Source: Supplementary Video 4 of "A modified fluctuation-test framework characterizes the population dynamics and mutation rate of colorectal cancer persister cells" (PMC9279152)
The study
The authors combine cell assays and mathematical models to study "persisters", the cancer cells that survive an otherwise lethal targeted therapy without being genetically resistant, and to measure how they behave under drug.

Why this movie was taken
It is one of four live-imaging movies, one per clone. These are persisters of WiDr clone B7 (human colorectal cancer line, BRAF V600E), left after 14 days in 1 µM dabrafenib (BRAF inhibitor) plus 50 µg/ml cetuximab (anti-EGFR antibody); the drugs were kept on during imaging. One field of view, three panels: left, nuclei (NucBlue, blue false colour); middle, CellEvent reporter of active caspase-3/7, a cell death marker (green false colour); right, merge. Widefield, 20x objective, one image every 45 min; printed clock 0.03 to 4.22 days. White arrows were added by the authors as a guide to the eye. Scale bar 200 µm.

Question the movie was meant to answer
What do the surviving cells do over several days of continued drug treatment, as seen from their nuclei and the caspase signal?

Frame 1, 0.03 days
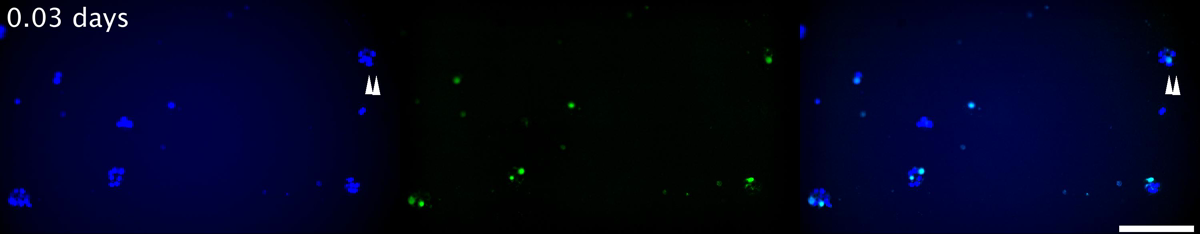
These colorectal cancer cells depend on BRAF V600E, which drives MEK-ERK signalling and, through it, proliferation and survival. In this cancer type, blocking BRAF alone is known to release feedback on EGFR, which restarts the pathway, so dabrafenib is paired with cetuximab to close that escape. The cells here have outlived 14 days of both drugs, probably through a reversible tolerant state rather than a resistance mutation. With the drugs kept on, their fate depends on the balance between arrest, occasional division and death. NucBlue marks the DNA of cells, living or dead; CellEvent becomes fluorescent on DNA once caspase-3/7 cleaves it, reporting apoptosis.

The population is now sparse: a few islands of roughly three to a dozen nuclei, plus scattered single cells, separated by empty substrate. The islands may be remnants of larger colonies or small clonal groups, which one frame cannot settle. Most island nuclei lack caspase signal, but most islands hold one or two positive cells, and several isolated nuclei, including the bright compact one in the close-up, are positive too. Death therefore sits beside survival within the same island. Because the cleaved dye stays on DNA, some of these may be older corpses. Division cannot yet be judged, including in the arrowed island.

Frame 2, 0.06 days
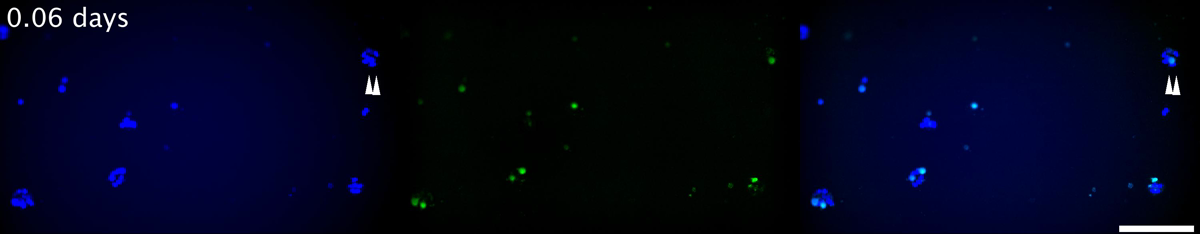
The persisters show no clear division or new death over these 45 minutes. The islands keep about the same membership, and the brightest caspase-positive nuclei, including those inside islands, remain positive. This fits non-cycling or slowly cycling survivors, but the interval is far too short to establish arrest. The persistent signal also cannot separate recent apoptosis from older corpses.

Cell positions are less fixed. Beyond a small shift shared by the whole field, the isolated pair moves by roughly a nuclear diameter or more and its two nuclei separate slightly, while the single nucleus nearby holds its place. One nucleus of the pair was already caspase-positive, so this is not evidence of division; a dying cell is probably losing adhesion, or its neighbour is moving. The arrangement of nuclei in one lower island also changes, consistent with cells shifting within it.

Several faint positives between islands vanish or appear elsewhere, so some isolated signals noted earlier are probably drifting dead cells or fragments rather than attached cells.

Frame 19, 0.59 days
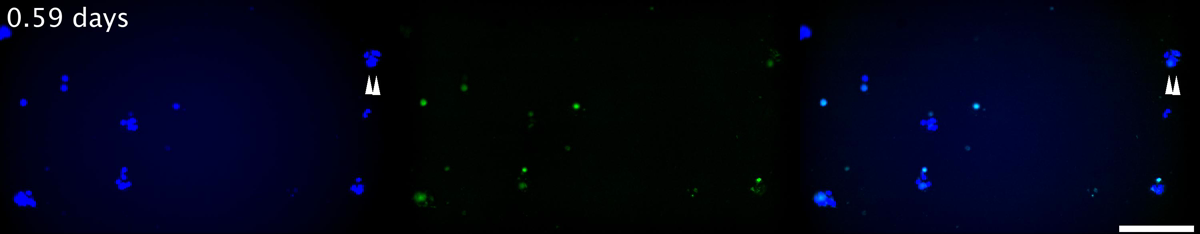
One persister appears to enter apoptosis during this half day. The single nucleus beside the isolated pair had almost no caspase-3/7 signal at first; it gains signal by 0.16 days, brightens through about 0.50 days and stays bright. Its DNA remains in place, so this is activation in a resident cell, not a corpse drifting in. The drugs therefore still kill some cells after two weeks, probably where survival signalling falls below the death threshold.

By contrast, the bright compact nucleus in the close-up barely changes, as expected of an older attached corpse. A small positive body now rests against the central island. It was not there in the first frame, so it probably drifted in dead and is not a casualty of that island.

Living cells keep moving. The ring-shaped island opens and rearranges, leaving one caspase-positive nucleus at its edge while its second positive broadens and dims among the living nuclei. The lower-left island compacts and its two sharp positives give way to one diffuse signal, perhaps as dead cells detach or break down. The small central island now resolves about one more nucleus, but without a visible mitosis, unstacking explains this as well as division. The arrowed island shows no clear division.

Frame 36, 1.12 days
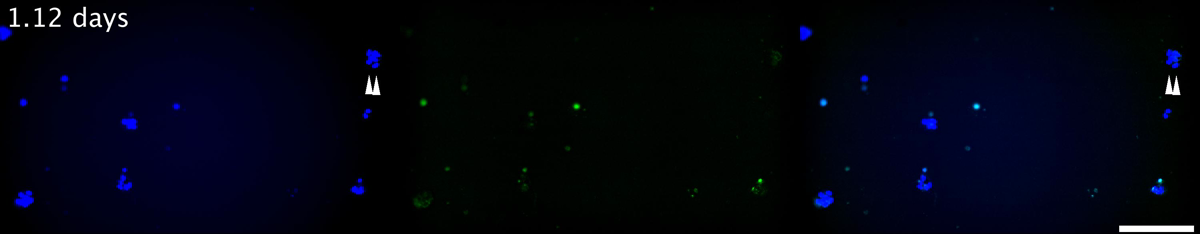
The persisters show fewer new deaths than fading old ones: no resident nucleus clearly turns on caspase-3/7 in this half day, while several positive cells lose signal. In the isolated pair, the caspase-positive nucleus gradually loses both its CellEvent and NucBlue signals as its neighbour stays bright, so its DNA is probably being degraded or released in late apoptosis. The lower-left island's diffuse caspase patch weakens gradually until about 1.0 days, leaving faint speckles over nuclei that remain, which supports the earlier suggestion that a dead cell there was breaking down or detaching. The positive spot in the arrowed island fades by about 0.85 days, and the diffuse one inside the ring-shaped island dims more slowly.

Uniform bleaching is unlikely, because the cell that activated caspase earlier and the bright compact nucleus stay strong. Dead cells thus last for different times, and falling signal does not mean recovery.

The survivors keep rearranging: the central island tightens while the arrowed and lower-left islands show more distinct lobes. Without a visible mitosis, spreading explains this as well as division.

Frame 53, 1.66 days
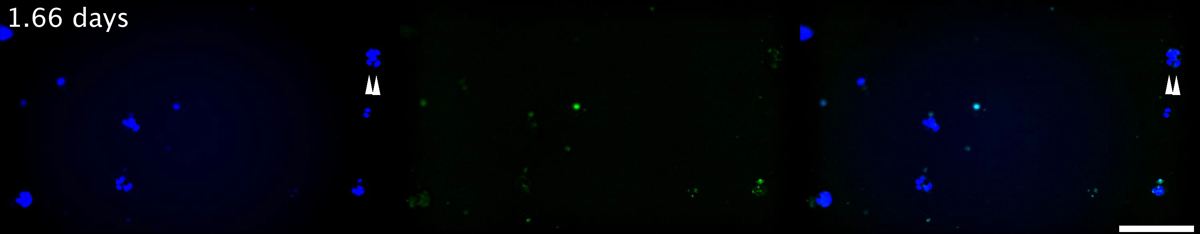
The one persister seen switching on caspase-3/7 earlier is now disintegrating. Its CellEvent signal starts to fall at about 1.2 days and its NucBlue, until then too bright on this display to show a loss, visibly follows from about 1.45 days, leaving a dim remnant by 1.66 days. Because DNA stain falls alongside the reporter, its chromatin is probably being degraded or released. This cell therefore stayed clearly detectable for a little over a day after activation. The caspase-positive nucleus at the edge of the ring-shaped island fades similarly, starting sooner. The bright compact nucleus stays strong, so it now carries the argument against general bleaching and shows how long some corpses persist.

The lower-left island leaves dead material behind. Near 1.55 days its living nuclei draw away from one side, and a faintly caspase-positive patch with little DNA stays on the substrate beside them, probably the residue of the cell that died there earlier.

No resident nucleus clearly becomes newly positive, so death remains infrequent in this small field. The survivor of the isolated pair stays caspase-negative and moves slightly after its neighbour's loss. The central island lengthens by about 1.3 days and then holds that shape, and the ring-shaped and arrowed islands rearrange without a clear gain in nuclei.

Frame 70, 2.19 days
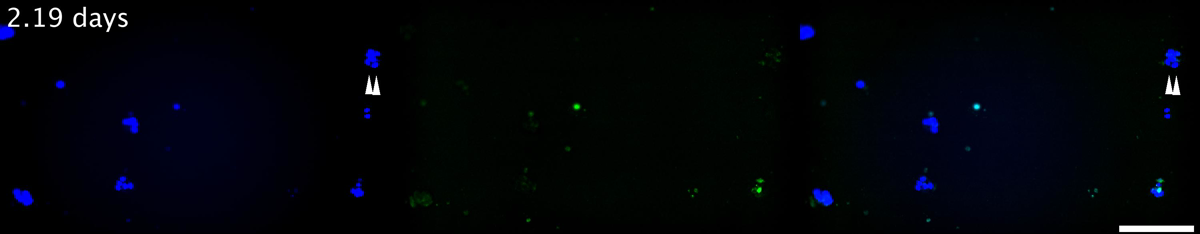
A second apoptosis has probably begun under continued drug, this time inside a group. In the lower-right island, caspase-3/7 signal over the nuclei is faint and speckled until 1.88 days, then jumps to a bright compact spot within one 45-minute step, at 1.91 days, and stays. It coincides with NucBlue in the island, and the older positive cell at the island's edge is still separately visible. The single cell that died earlier took about ten hours to brighten; so sudden a rise could be rapid activation in a resident cell, but a dead fragment settling onto the island would look the same. The neighbouring nuclei stay negative, so any death is confined to one cell.

A small positive body with little DNA also brightens just outside the lower-left island from about 1.75 days and is gone after 2.06 days. It behaves like loose debris.

The earlier apoptotic single cell loses nearly all its remaining DNA and caspase signal, completing its slow disintegration.

The lower-left island stays rounded until about 2.00 days, then stretches into two lobes, while the ring-shaped island partly closes its gap. Without a visible mitosis, both changes suggest moving cells rather than growth. The arrowed island still shows no clear division.

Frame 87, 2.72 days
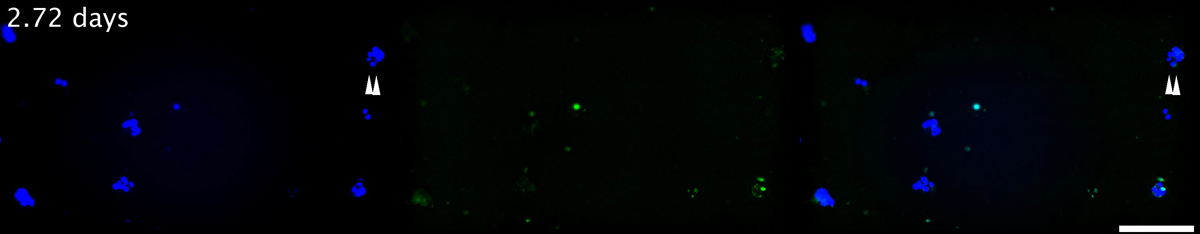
At least one persister has probably divided under continued drug. The lone caspase-negative nucleus, apparently the survivor of the former isolated pair, has enlarged since losing its neighbour and is large and round at 2.38 days. At 2.41 days, one 45-minute step later, it appears as two touching nuclei, which turn together, stay paired and remain caspase-negative. With no neighbour close enough to have moved in, and no caspase signal to suggest apoptotic fragmentation, mitosis is the best explanation, although no mitotic figure is seen and a binucleate cell or two overlapping nuclei remain possible.

The ring-shaped island also goes from about five resolvable nuclei to six or seven, mostly after 2.38 days, and the central island's nuclear area grows by about 15%. Its cells are also spreading, so unstacking could contribute, but both changes fit the addition of cells. Slow, occasional cycling now looks more likely than complete arrest, perhaps sustained by residual or rerouted pathway signalling.

No resident nucleus clearly becomes newly positive. The recent apoptotic signal in the lower-right island persists without spreading to its neighbours, and the arrowed island reshapes without clear division.

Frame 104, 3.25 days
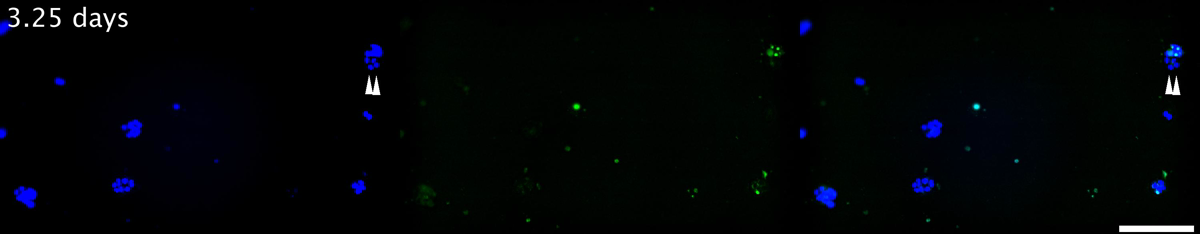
The arrowed island now begins to die in part under continued drug. Its caspase-3/7 signal is only faint and diffuse through 2.97 days, then sharp spots appear at 3.00 days and multiply over its upper nuclei; a rounder, nucleus-sized positive body joins them by about 3.2 days while the lower nuclei stay negative. Because this rises in a resident group within a few hours, it is probably new apoptosis, either in several cells or in one or two breaking into apoptotic bodies. Dying neighbours might share low survival signalling through lineage or local contact, but one island cannot show this.

Meanwhile other groups probably gain cells. The ring-shaped island now resolves about eight nuclei, from six or seven, and the central island's nuclear area rises by about a third as more nuclei become distinct. Corpses elsewhere do not enlarge, so this is not a change in display; flattening and unstacking contribute, yet slow division is the simplest common explanation.

The small positive body that had rested against the central island since the first hours slides along its edge and drifts away, so it was a loose corpse and not a fresh death. In the lower-right island a caspase-positive spot shifts toward the rim.

The probable daughter pair stays caspase-negative, which argues against apoptotic fragmentation. Its nuclei draw closer and partly overlap, so a binucleate cell remains possible.

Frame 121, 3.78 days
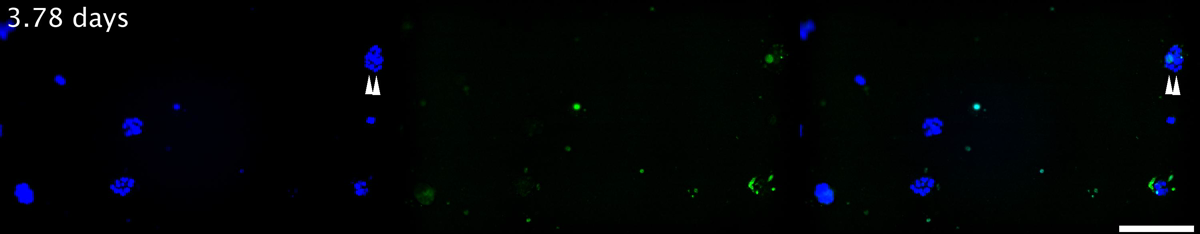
The arrowed island keeps its dead and still gains nuclei. Most of its sharp caspase-3/7 spots disperse, leaving small specks at the rim, but the rounder nucleus-sized positive body stays and moves about among the living cells. That favours one or two cells breaking up over the death of several. Around it the island's nuclear area grows by about a quarter and roughly eight resolvable nuclei become about eleven, almost all caspase-negative. Spreading helps to reveal them, yet the larger area suggests slow division alongside death. The ring-shaped island widens in the same way.

Death or its debris gathers at the lower-right island. A thin bright arc, absent at 3.62 days, wraps one margin at 3.66 days, then shortens into a V. It contains almost no NucBlue and the nuclei beside it stay negative, so it is probably reporter-positive material from a dying or dead cell stretched along the margin, though sudden activation in a flattened edge cell is possible.

The lower-left island compacts quickly, and the central one briefly opens into a crescent. The two caspase-negative cells just below the arrowed island, side by side until 3.59 days, abruptly crowd together and move by about a nucleus's width within a few hours, so that their nuclei merge into one blocky outline that cannot be counted.

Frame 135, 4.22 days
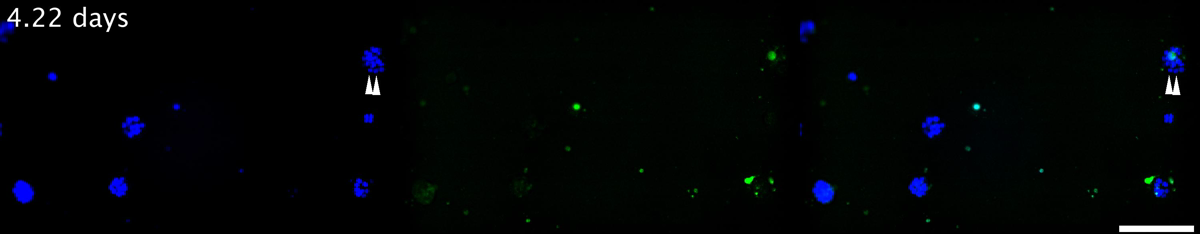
The persisters end the movie mostly alive under continued drug, and at least one group has probably divided. The cells just below the arrowed island, two nuclei for most of the movie, spread out of their single outline into about four lobes, still caspase-negative and covering more area than the original pair; their overlap leaves the exact number open. The arrowed island ends with about a dozen resolvable nuclei.

No clear new caspase-3/7 activation appears. At the lower-right island the arc finishes contracting into one bright clump by about 3.95 days. It contains almost no DNA and lies outside negative nuclei, consistent with dead material being rolled up or detaching, while older positive bodies remain around the rim. The arrowed island loses rim specks but keeps its nucleus-sized positive body, which brightens.

The probable daughter pair shows a single rounded outline from 3.84 days onward and moves, still caspase-negative: stacked daughters, a binucleate cell or a lobed nucleus all remain possible. The ring-shaped island compacts late.

Across four days, then, several islands enlarge to nearly twice their lowest nuclear area while a few cells die asynchronously. That fits survivors that cycle slowly with continuing low-level death, but one small field cannot give rates, and the bright corpse lasting throughout shows that counting positive nuclei would overstate new deaths.

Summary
BRAF V600E drives MEK-ERK signalling, which supports proliferation and survival in these cells. Dabrafenib blocks BRAF and cetuximab closes the EGFR escape route, so the persisters are cells that tolerate this loss. They begin as sparse islands and single cells, already mixed with caspase-3/7-positive cells.

The islands last 4.22 days, with living cells moving and repacking. Death is asynchronous. A single cell gains caspase signal by 0.16 days, stays bright until about 1.2 days, then loses reporter and DNA signal. Probable apoptosis follows in the lower-right island at about 1.9 days and in part of the arrowed island from 3.00 days, while neighbours stay negative.

Numbers hold roughly steady for two days, then most groups grow. From about 1.7 to 4.2 days the nuclear area of the central, ring-shaped and lower-left islands rises 1.7- to 2-fold and that of the arrowed island about 1.5-fold. Resolvable nuclei go from about five to nine in the ring and from about five to a dozen in the arrowed island, and the pair below it ends with about four. A bright corpse does not enlarge, so display changes do not explain this. Unstacking and nuclear enlargement contribute, but slow proliferation is the best explanation.

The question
Under continued drug, most surviving groups persist, rearrange and probably multiply slowly, while some cells die at different times. The movie answers partly. Death is most directly seen in the newly positive single cell at 0.59 days, gone by 2.19, and in the arrowed island at 3.25, where one nucleus-sized positive body remains at 4.22 among many negative nuclei. Division is inferred from the fuller islands at 4.22 days and from a lone round nucleus that became two lobes at 2.41 days, although these later merged into one outline. No mitotic figure was resolved at this magnification and 45-minute sampling, and overlap prevents exact counts. One field cannot give birth or death rates, and nothing here tests whether the survivors are drug-tolerant or genetically resistant. In lung cancer cells under EGFR inhibition, a fraction of persisters also resumes proliferation in drug, and these cells return to drug sensitivity after withdrawal (PMC8198243).

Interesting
1. Dead cells last for very different times. The activated single cell disintegrates within about two days, whereas one compact positive nucleus lasts throughout, and another positive body beside the central island was a loose corpse that later drifted off. Corpse counts could therefore misstate death rates. Confidence is high; dating each activation and tracking its loss, with a membrane-integrity dye, would measure corpse lifetimes.

2. Caspase signal stays local and begins at different speeds: the single cell brightened over about ten hours, whereas the lower-right and arrowed islands gained bright spots within about one 45-minute step. Shared drug exposure may meet differing ERK activity or apoptotic thresholds, though some sudden signals could be settling fragments. The pattern is clear, the cause a guess. An ERK reporter with lineage tracking could test whether signalling or ancestry predicts death.

3. Growth and death coexist in one island: the arrowed one gains nuclei over the same days in which it carries dying cells, while the lower-right one gains little and collects debris. Net growth may thus hide turnover that differs between islands. Confidence is moderate because nuclei stack. Confocal imaging with a histone or cell-cycle reporter, plus drug washout and re-challenge, would separate division from unstacking and tolerance from resistance.

